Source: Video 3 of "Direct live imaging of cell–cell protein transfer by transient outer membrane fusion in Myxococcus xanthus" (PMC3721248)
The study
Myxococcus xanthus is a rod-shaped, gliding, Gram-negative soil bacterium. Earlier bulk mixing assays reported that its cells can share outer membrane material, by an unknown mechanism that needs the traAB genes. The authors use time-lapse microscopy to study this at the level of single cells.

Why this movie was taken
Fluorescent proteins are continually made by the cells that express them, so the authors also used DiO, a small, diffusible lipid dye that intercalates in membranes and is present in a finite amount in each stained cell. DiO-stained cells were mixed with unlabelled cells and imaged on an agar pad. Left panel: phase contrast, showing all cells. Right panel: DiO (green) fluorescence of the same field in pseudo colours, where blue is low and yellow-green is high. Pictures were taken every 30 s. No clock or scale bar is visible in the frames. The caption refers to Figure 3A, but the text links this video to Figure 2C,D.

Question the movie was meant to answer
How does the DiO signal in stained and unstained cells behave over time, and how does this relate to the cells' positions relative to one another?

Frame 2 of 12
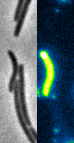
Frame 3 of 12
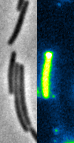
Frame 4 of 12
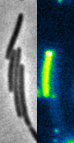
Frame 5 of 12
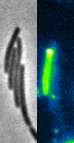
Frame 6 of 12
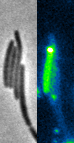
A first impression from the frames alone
The recipient that gains dye slows down as transfer begins; the dark passing cell keeps its speed. By eye, the middle cell's front pole advances in large, similar steps over frames 2-4. The steps shrink over frames 4-6, are about a quarter of the early size over frames 6-9, and partly recover over frames 9-12. The slowdown coincides with the appearance of DiO. The passing cell slides along the other flank of the same donor at a nearly constant, fast pace over frames 4-8 and takes up no visible dye. Inference: a productive outer membrane junction may act as an adhesive or viscous brake, or slow sliding may be what allows a junction to form. TraA-dependent cell adhesion is known from other work. An alternative is that the middle cell slows because its front leaves the neighbours' groove and moves onto open agar. This is one pair of cells.

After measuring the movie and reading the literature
Dye-receiving cell slows, but undyed cells do too
A gliding bacterium that picks up dye from a neighbour slows about fourfold shortly afterwards, but cells that touched a donor without picking anything up also slowed or stopped, so these few events do not show that the membrane connection acts as a brake.

What cannot be tested here comes first. Whether a membrane junction brakes gliding needs tra mutants, many pairs and faster imaging; none is available. What follows is a count of a few events.

In Video 3 two unstained cells slide along a dye-loaded donor. The one squeezed between donor and a motionless neighbour becomes labelled; the other stays dark. The labelled one does slow: both its poles go from about 15 px per 30 s to about 3-4 px over frames 6-9, then recover to 6-8 px, with the motionless cell as a ruler. The dark cell keeps 12-16 px beside the donor. But it was slower before contact (10 and 8 px) and stopped after leaving the donor, still unlabelled.

The slowing is not simultaneous with dye entry. Dye is present by frame 4, in the pixels and in the paper's plot (Fig 2D), during a full-speed step. Slowing follows one frame later and is deepest once dye has levelled off. Speed then recovers while contact with the donor is unchanged.

Other movies cut both ways. Against my reading, all three recipients that were moving fast when label appeared later slowed: this one, the Video 2 recipient (own steps 21, 10, 5 px) and the Video 5 recipient, which stops while linked to its donor by a tube (Fig 4C, hand-read). In the last two, slowing comes as or after the cells part, so side-by-side adhesion is not acting, though a tube might tether. For my reading, both contacts without transfer also ended in slowing: the dark cell in Video 3, and the first pass in Video 2, where the cell stalled and reversed. In Video 2 the same pair slid past each other equally fast at full overlap without transfer (32 and 37 px) and with it (28 and 37 px). Slow sliding is not required for transfer: label appeared during fast movement in three of three. Video 1, where the recipient stops first, is spoiled by other cells stopping too.

So slowing soon after contact is common in this small set with or without transfer. Ordinary stop-and-go gliding, reversal or crowding is the simplest account; in Video 3 the tip leaves its neighbours and meets a counter-moving cell just as it slows, but that cause is inferred from one event.

The paper shows these cells and plots their dye, but I found no speeds. The nearest known result is that speeds were similar in tra+ and tra- mixtures for the first day or more (PMC3325183). My searches found no speed aligned to transfer onset.

Verdict: the slowdown is real; its link to transfer is not shown. Interest is low.

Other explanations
1. OM junction or tube as a brake or tether (about 12%). For: 3 of 3 moving recipients slow after label appears; Video 5 recipient stops while tube-linked; donor comoves at f6-7 in Video 3; TraA is an adhesin in the literature. Against: 2 of 2 non-exchanging contacts also end in slowing or reversal; no relative-speed deficit in Video 2 at overlap; recovery with unchanged contact in Video 3; similar speeds in tra+ and tra- mixtures for the first day or more (PMC3325183).
2. Slow sliding is needed before a junction can form (about 3%). For: Video 1 recipient nearly stops from frame 12 before green rises. Against: label appears during fast movement in 3 of 3 other recipients (Videos 2, 3, 5); in Video 1 another red cell (by about f4-8) and a green cell (by about f9) stop as well.
3. Counter-moving cell or three-cell crowding: part of the best explanation; not separable from leaving the groove with one event. In Video 5 the recipient's front also curls near other cells as it stops.
4. Field-wide arrest or phototoxicity (about 5% for Video 3): the recipient later speeds up and the passing cell is fast while the recipient is slow; plausible in Video 1.
5. Drift, splice or pole misreading: excluded in Video 3 by the fixed cell and by front/rear agreement.

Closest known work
Nearest: PMC3325183 (Pathak 2012, opened in passages): A-motile cells had similar speed, reversal frequency and percent moving in tra+ and tra- mixtures for the first day or more; Tra-dependent block of movement by day 2. Same system; population over days, not per contact.
PMC3721248 (source, opened): same cells; dye kinetics and non-exchanging contact; no speeds.
PMC8651087 (Balagam 2021, opened in passages): TraAB overexpression raises adhesion and suppresses reversals, independent of OM exchange; not sliding speed at transfer.
PMC6626042 (Cao 2019, opened in passages): TraA foci form at contact and disappear as cells separate; proposes gliding stresses bound membranes; no speed versus transfer in the passages read.
PMC12045341 (2025 preprint, opened in passages): suggests sliding may power zippering; no such measurement in the passages read.
PMC4550276 (opened in passages): trail following and mechanical alignment, context only.
Left as new: only the per-event alignment of speed to transfer onset, in 3 recipients, without a transfer-specific effect shown.

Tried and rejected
Stage drift and bending: rejected. Contact length as predictor of speed: constant f4-10 while speed falls and recovers. Full pseudo-colour dye curve of the recipient: abandoned for bleed-through and panel offset; onset checked in the exposed rear only. Possibility that the passing cell was labelled when it stopped: its lane equals bleed-through. Automatic recipient tracking in Video 5: failed because the intensity mask reached the crop limits; replaced by hand-reading Fig 4C. My first report called Video 5 untrackable and omitted the fall in the Video 2 recipient's own speed after transfer; both are now counted against my reading. Video 1 as a repeat: rejected because other cells also stop. Videos 4 and 6: viewed only.

